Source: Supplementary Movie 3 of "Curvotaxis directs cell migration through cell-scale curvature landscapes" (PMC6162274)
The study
The authors make very smooth, edge-free surfaces shaped as arrays of hills and valleys at about the scale of a cell, replicate them in PDMS coated with fibronectin, and examine how cells behave on them.

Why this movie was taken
It is part of the time-lapse description of untreated mouse mesenchymal stem cells on the S3/30 surface (30 µm period, 3 µm amplitude). According to the methods, live cells were stained with CellTracker Red, a whole-cell dye; they appear white here. No separate nuclear marker is stated for this movie. The background is a map of the surface, from blue (concave, valleys) to yellow (convex, hills); surfaces were imaged at the end of the acquisition. Coloured lines are tracks; the text cites this movie for tracking of nuclei. Single panel; tracking was done on maximum projections of confocal Z-stacks. The printed clock runs from 30 to 1170 min; the frame interval is not stated. Scale bar 50 µm.

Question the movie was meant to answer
How do the cells and their nuclei move and position themselves over time relative to the concave and convex parts of the surface?

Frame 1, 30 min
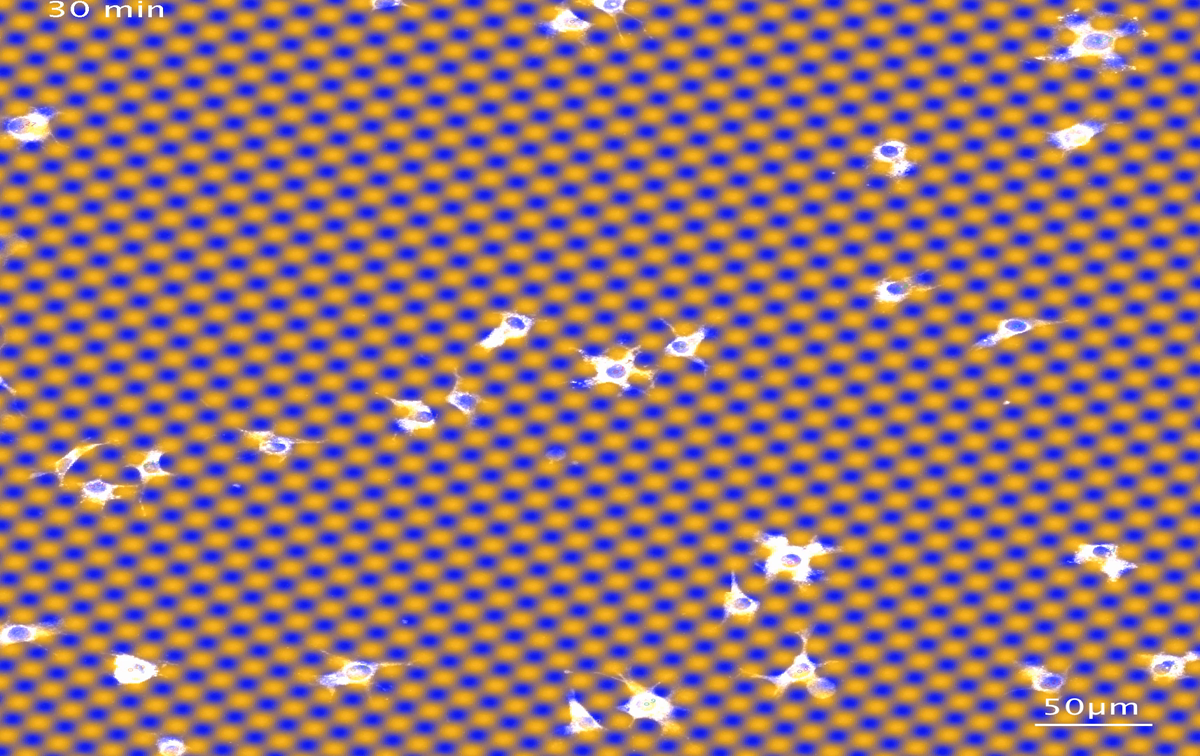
Mouse mesenchymal stem cells are spreading on a smooth, fibronectin-coated landscape of hills and valleys whose spacing is about the size of a cell. Such cells normally grip fibronectin through integrins, push out actin-driven protrusions and pull against their adhesions with actomyosin. The cytoskeleton transmits these forces to the nucleus, the largest and stiffest organelle, so curvature could influence both where a cell crawls and where its nucleus rests. With no edges to guide the cells, the movie tests whether they respond to curvature itself.

By 30 min on the clock, the cells are attached and partly spread, mostly single and sparse, so many have free surface around them. Some remain compact, others are drawn out along one axis, and several are star-shaped, with arms reaching past the nearest relief units. CellTracker fills the cytoplasm, leaving the nucleus as a dimmer oval through which the map shows. Many of these ovals already lie over or close to concave spots, although a few look off-centre or show convex map beneath.

Early nuclear settling into valleys is therefore plausible, but cells may simply have landed there. No tracks have accumulated yet, so one frame cannot separate initial placement from active migration, nor show whether nuclei stay put.

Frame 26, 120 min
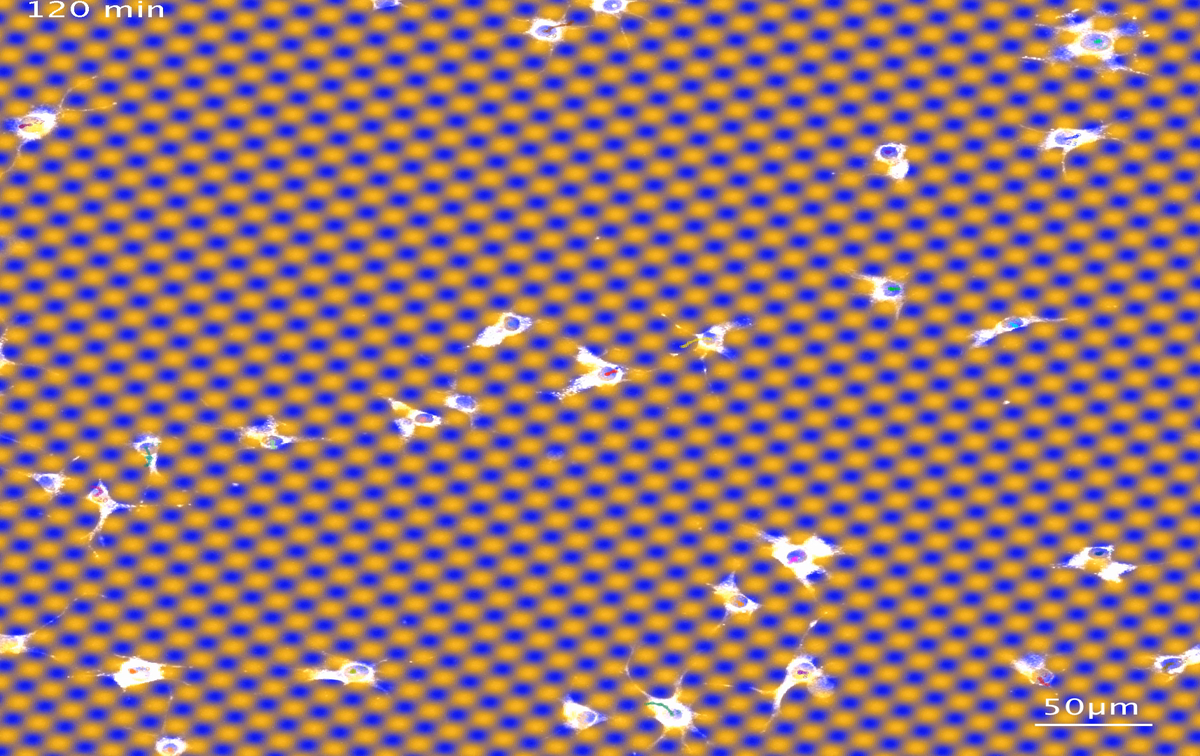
The cells are remodelling their edges faster than they move their nuclei. The star-shaped cell near the centre withdraws its arms on one side and extends on the other, becoming polarised, yet its nuclear track stays a short scribble over the same concave spot. Several other cells also change arms with little nuclear displacement, and a few barely change at all.

This fits actin protrusions probing the relief while the nucleus stays held, probably by a balance of actomyosin pull and curvature-dependent compression. Slow early migration could produce the same short tracks, so capture by valleys is not yet shown.

A minority do travel. The neighbour of the star-shaped cell shifts by about 25 µm (distances are scaled to the 30 µm relief period, which the printed bar contradicts), trailing a longer track. Its nucleus leaves one concave spot, crosses higher ground around 75–90 min and lies at the edge of another by 105–120 min. Higher ground is therefore passable, perhaps as a brief transit between valleys. Elsewhere a drawn-out cell retracts into a compact form, while a nearby cell grows a long, thin process.

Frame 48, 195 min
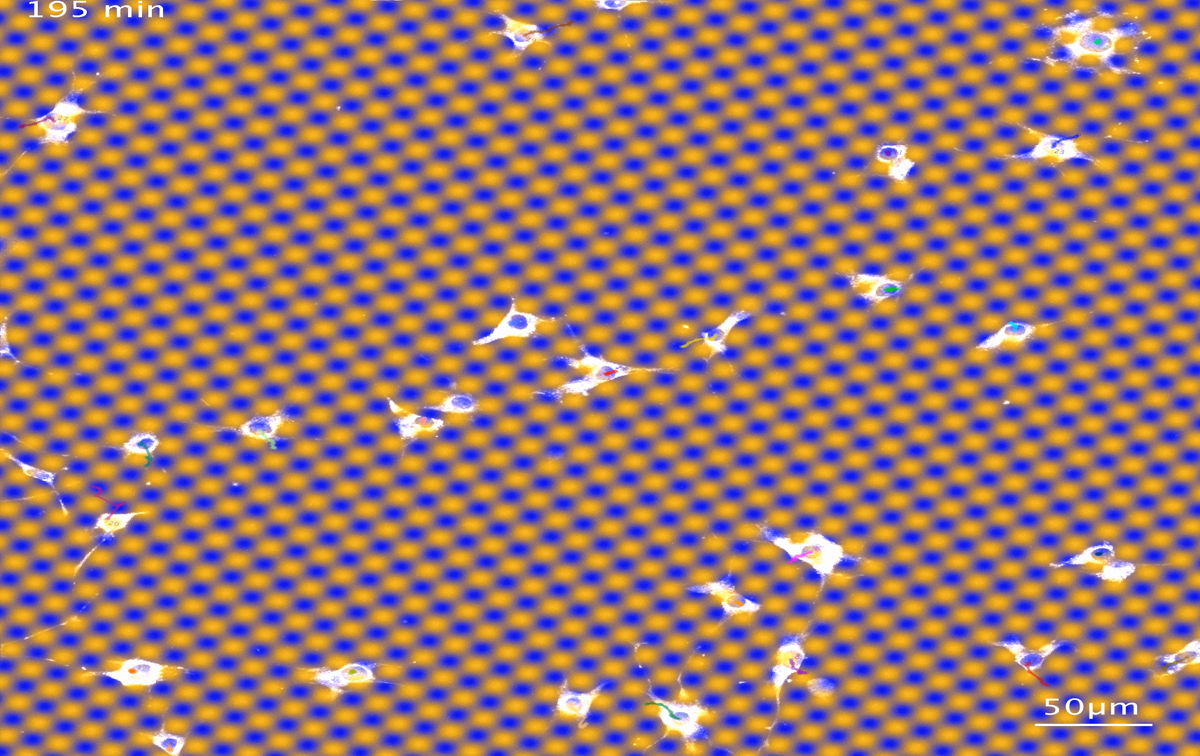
Nuclear movement now looks stepwise: some nuclei relocate by roughly one relief unit, then stop while the cell edge keeps working. The clearest case is the small cell just above the scale bar. Its nucleus moves by about 150 min onto a concave spot and stays there through 195 min, while the cell spreads two arms to either side. This pattern suits a valley acting as a temporary resting place, probably because actomyosin tension presses the nucleus down less there than on a hill.

Other nuclei stay over concave ground, including one whose drawn-out cell shortens its processes. Yet the large bright cell holds its nucleus over a valley until about 165 min, then advances it toward convex ground. Traction at the front may have overcome whatever held it; random wandering remains possible. The forked cell near the left edge also shifts its body while one arm lengthens into a thin process whose tip keeps advancing, so that arm is exploring rather than simply trailing. Valleys therefore do not trap nuclei permanently, and these few moves cannot establish a preference.

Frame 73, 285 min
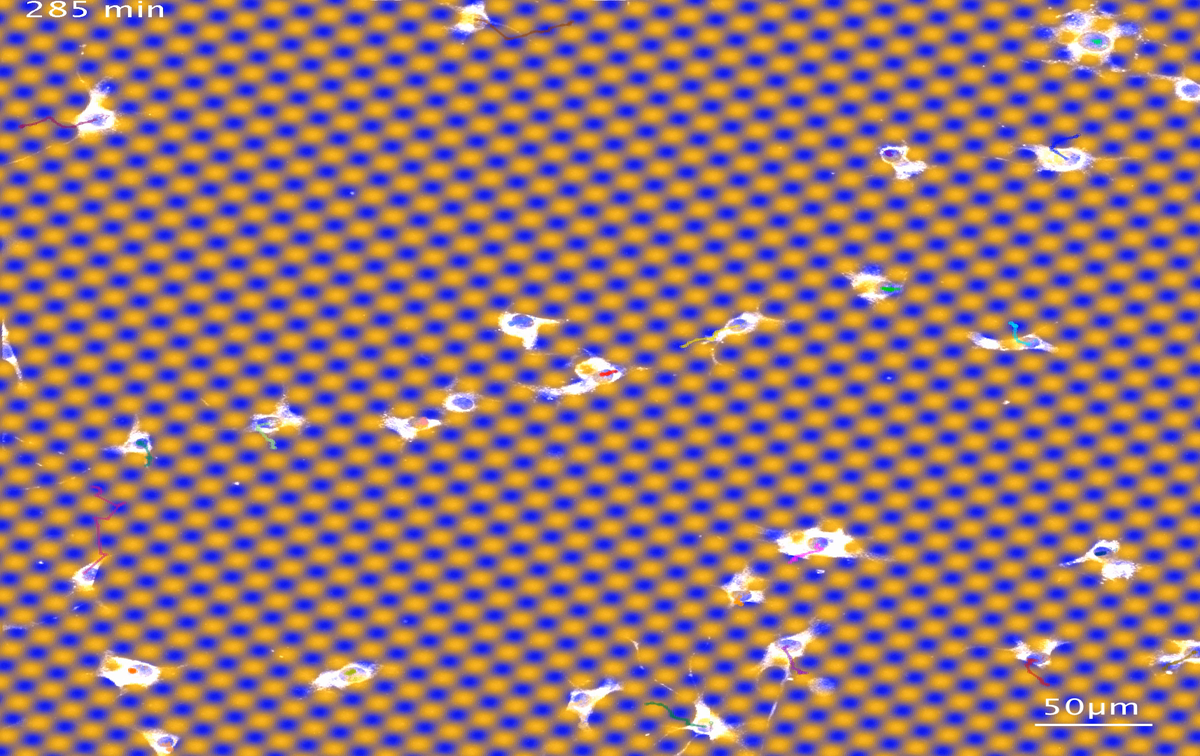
The population is splitting into a few migrators and many cells whose nuclei hardly move while their edges keep remodelling. The cell near the upper left crosses convex ground around 240 min. By 270–285 min its oval nuclear region lies over concave map again, trailing a thin rear process, as expected if hills are crossed and valleys are where nuclei pause. The large bright cell gives a complete hop: its nucleus passes mixed ground at 195–210 min and lies over the adjacent valley, about 30 µm from its start, from 225 min onward. The cyan-tracked cell toward the right likewise shifts its nucleus about 25 µm, to the edge of another concave spot, then stretches along a new axis with little further displacement.

Near the lower left, another cell moves its body along the line of its long, thin process, so that process probably acted as an adhesive lead. In contrast, the polarised cell left of centre swaps its arms around a nucleus that stays over the same valley.

Actomyosin traction probably moves a nucleus only when one front wins. Persistent crawling on such a regular relief could also produce these crossings, so dwell times are needed.

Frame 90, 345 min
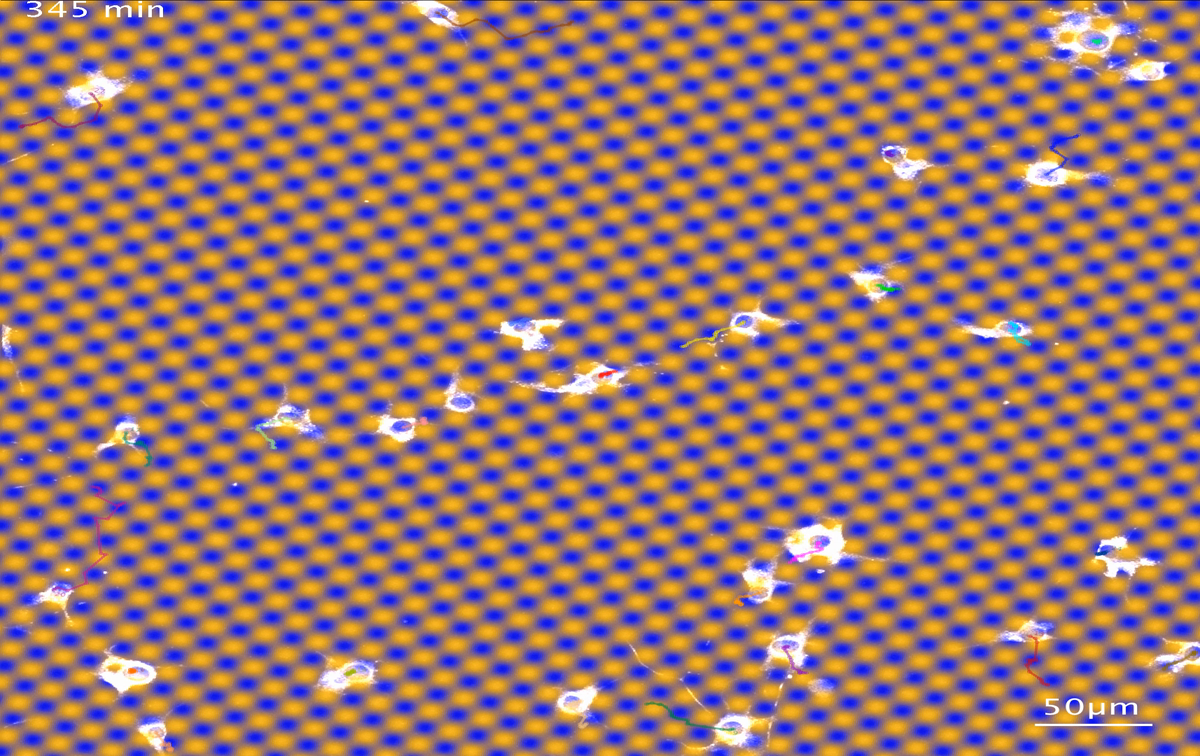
Nuclei keep hopping between neighbouring curvature sites, and the moves now run both ways. In the forked cell left of centre, the nucleus shifts off convex ground as the body gathers around its leading side; by 330 min its oval lies over a valley, where it remains at 345 min. The cyan-tracked nucleus returns close to the concave spot it had occupied earlier. Such returns argue against purely persistent crawling, although random wandering could produce them.

The upper-left migrator counters a simple trapping picture: its nucleus leaves its valley between 300 and 315 min, crosses convex ground, and the cell turns. A new front probably redirected actomyosin pull. The small cell above the scale bar also moves on, making its earlier valley stop temporary.

Meanwhile, the large bright cell shortens around a nearly stationary nucleus, and the large spread cell at the upper right keeps its nucleus in place as a neighbour approaches.

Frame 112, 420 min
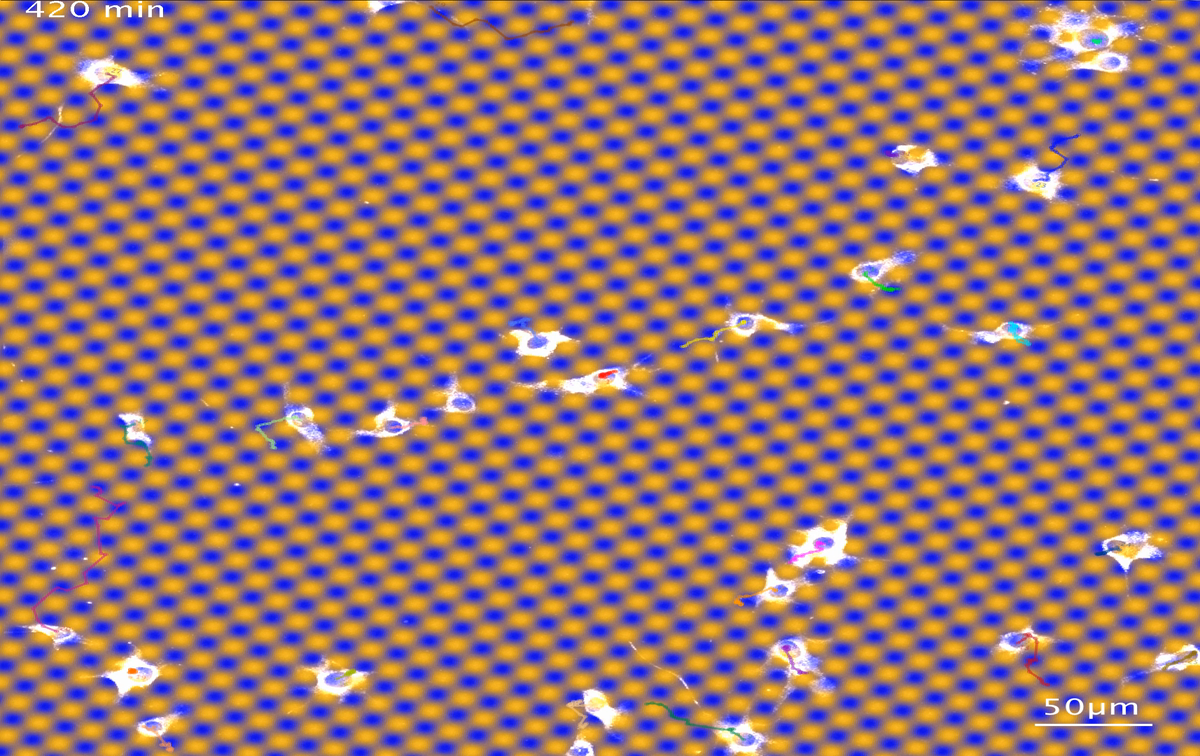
Several nuclei reach valleys as their cells reorganise, while others still sit on hills. The small neighbour of the large bright cell moves off mixed ground by about 375 min. Its nucleus then stays near a concave spot to 420 min while the cell re-forms its arms. The cell above the central elongated one draws its fork together around a nucleus that comes to lie over a valley. The green-tracked nucleus also shifts onto concave map before its cell extends an arm the other way. Traction probably delivers the nucleus, and lower compression in the valley may then help hold it.

The large bright cell is the cleanest case of uncoupling: it reshapes its edge and loses its long process around a nearly fixed nucleus.

Against this, the upper-left migrator advances and now shows convex map beneath its nuclear region. Curvature therefore looks like a bias that traction can override. At the upper right, the neighbour closes on the large spread cell without displacing its nucleus.

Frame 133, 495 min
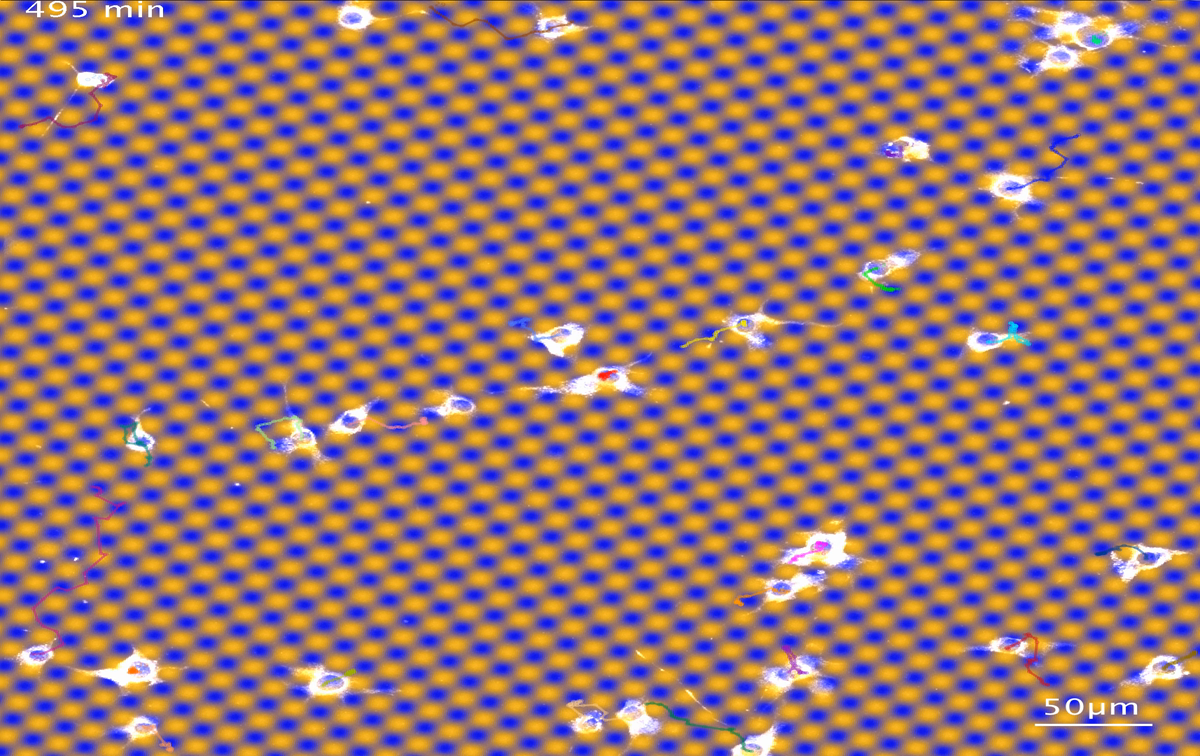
Nuclei in several cells make discrete valley-to-valley hops, and the cell body appears to lead. The cyan-tracked cell shows this best: after its long stay it gathers its cytoplasm to one side by 465 min, then its nuclear oval appears over the adjacent concave spot at 480 min and remains there at 495 min. Probably a front wins adhesion and actomyosin traction then draws the nucleus over the intervening saddle or slope.

The cell left of centre makes a similar step of about 30 µm, one relief period, showing convex map beneath its nucleus around 465–480 min and concave map again at 495 min. The navy-tracked cell near the right edge also moves its nucleus off convex ground into a valley. Brief crossings between longer stops strengthen the case for curvature bias, though dwell times still need counting.

The upper-left migrator instead stalls, then draws in by 480 min to a compact, uniformly bright body, still tethered by thin retraction fibres, in which the nuclear oval can no longer be seen. Rounding for division is the likeliest reading, although detachment of its front could also compact it. At the upper right, the neighbour crawls along the large spread cell, whose nucleus still holds.

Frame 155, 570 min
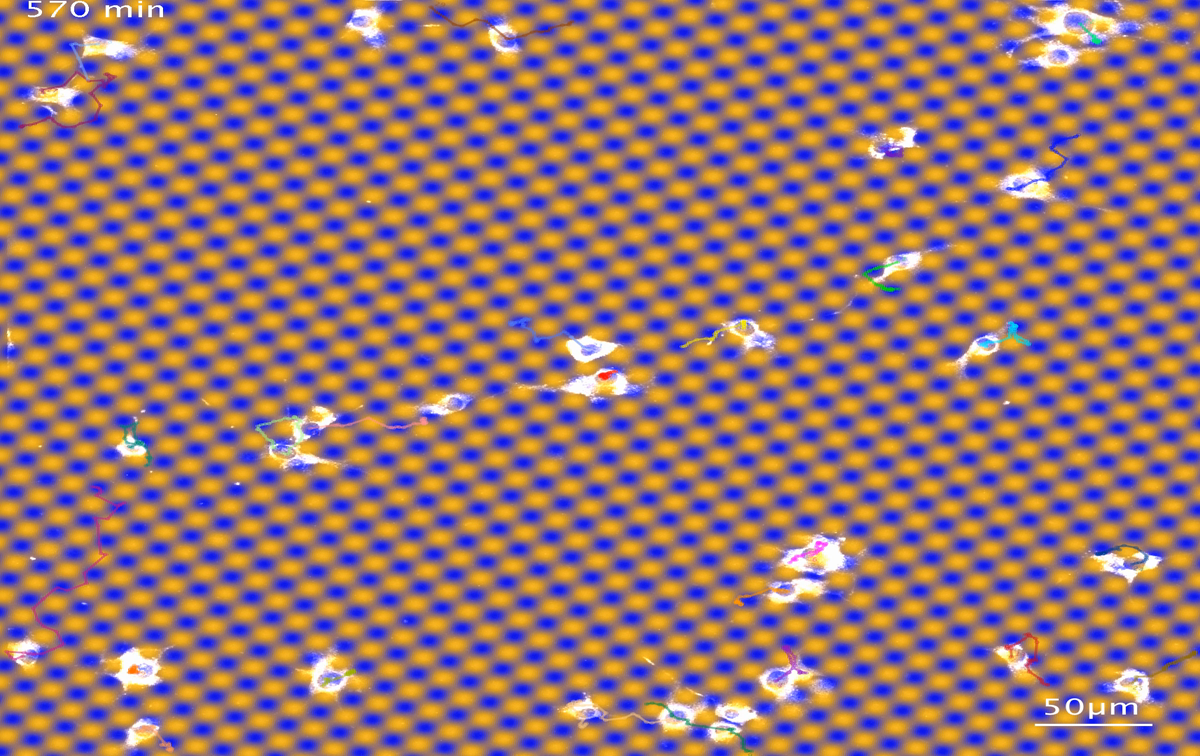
Two cells divide. At the upper left, the compact body at 495 min becomes two adjoining cells by about 510–525 min, and these respread and separate by 570 min. Near the bottom, a second cell rounds into a smooth, uniformly bright ball at 540 min, shows two lobes at 555 min and is two separating cells by 570 min. Both cells had crawled across the relief beforehand, then released most of their spread area, as expected for mitotic rounding. One upper-left daughter has concave map beneath its nuclear region at 525–540 min but convex or mixed map by 570 min, as does its sister, so division does not deliver both nuclei to lasting valley positions.

Compaction alone does not signal division. The cell above the central elongated one withdraws its tail, gathers around 525–540 min, then respreads as one cell. Its nucleus shifts nearly 30 µm and lies over concave map at 570 min, probably because released adhesions let cortical tension gather the body before new arms formed.

The cyan-tracked nucleus stays near its new valley as its cell elongates. Left of centre, two cells converge, adding contact as another influence. The large spread cell's nucleus at the upper right, long stationary, moves at 540–555 min and lies over an adjacent concave spot, about 30 µm away, by 570 min.

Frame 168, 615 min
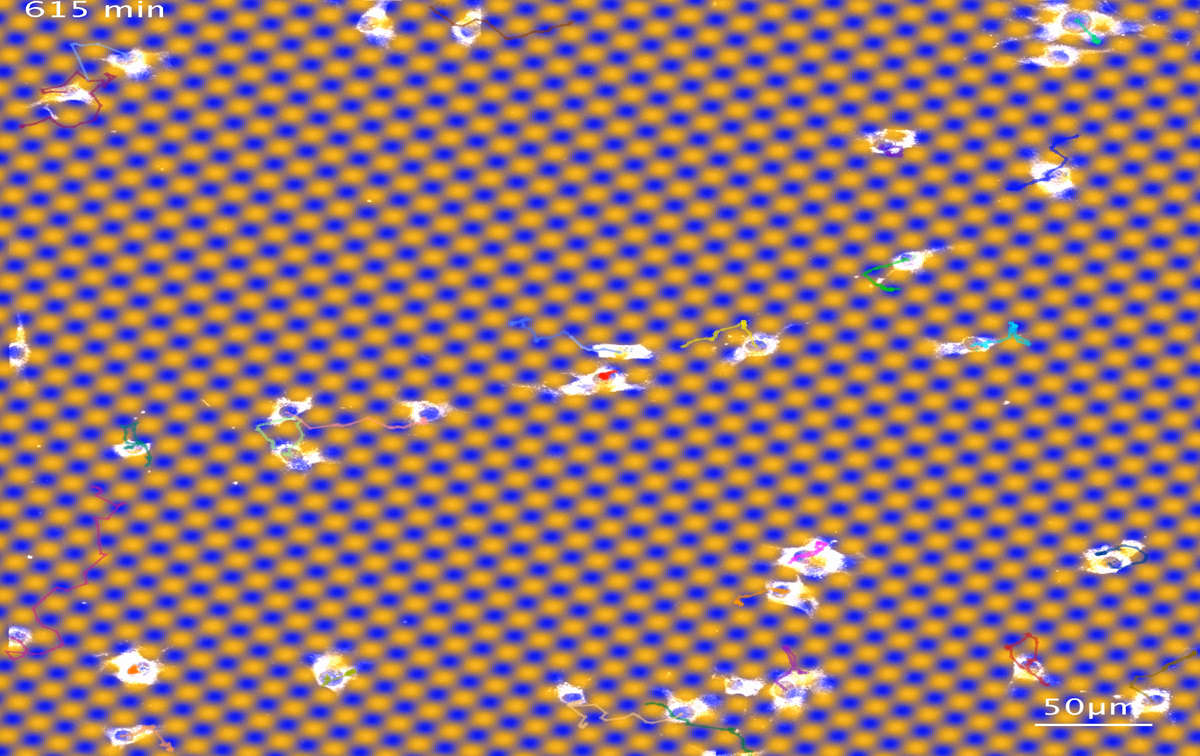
Cells are delivering nuclei to new valleys behind a leading cytoplasmic front. In the yellow-tracked cell right of centre, cytoplasm bulges ahead while the nucleus sits over convex or mixed ground. Between 585 and 600 min the nucleus follows by about 15 µm, and by 615 min it lies over concave map as the cell sends out a thin process. Adhesion at the front probably lets actomyosin draw the nucleus off the higher ground. The cyan-tracked cell shows the opposite phase: its front lengthens while its nucleus barely moves.

The large bright cell breaks a long hold: its nucleus has crossed mixed ground since about 555 min and by 615 min is at the edge of the valley it occupied at the start. The upper-right cell keeps its nucleus over the concave spot it reached earlier. One daughter of the upper-left division moves away with concave map beneath its nucleus at 585–600 min; its sister stays stretched across convex ground.

The two cells that met left of centre draw apart. The daughters of the bottom division also separate, one spreading toward a neighbour and the other heading out of the field.

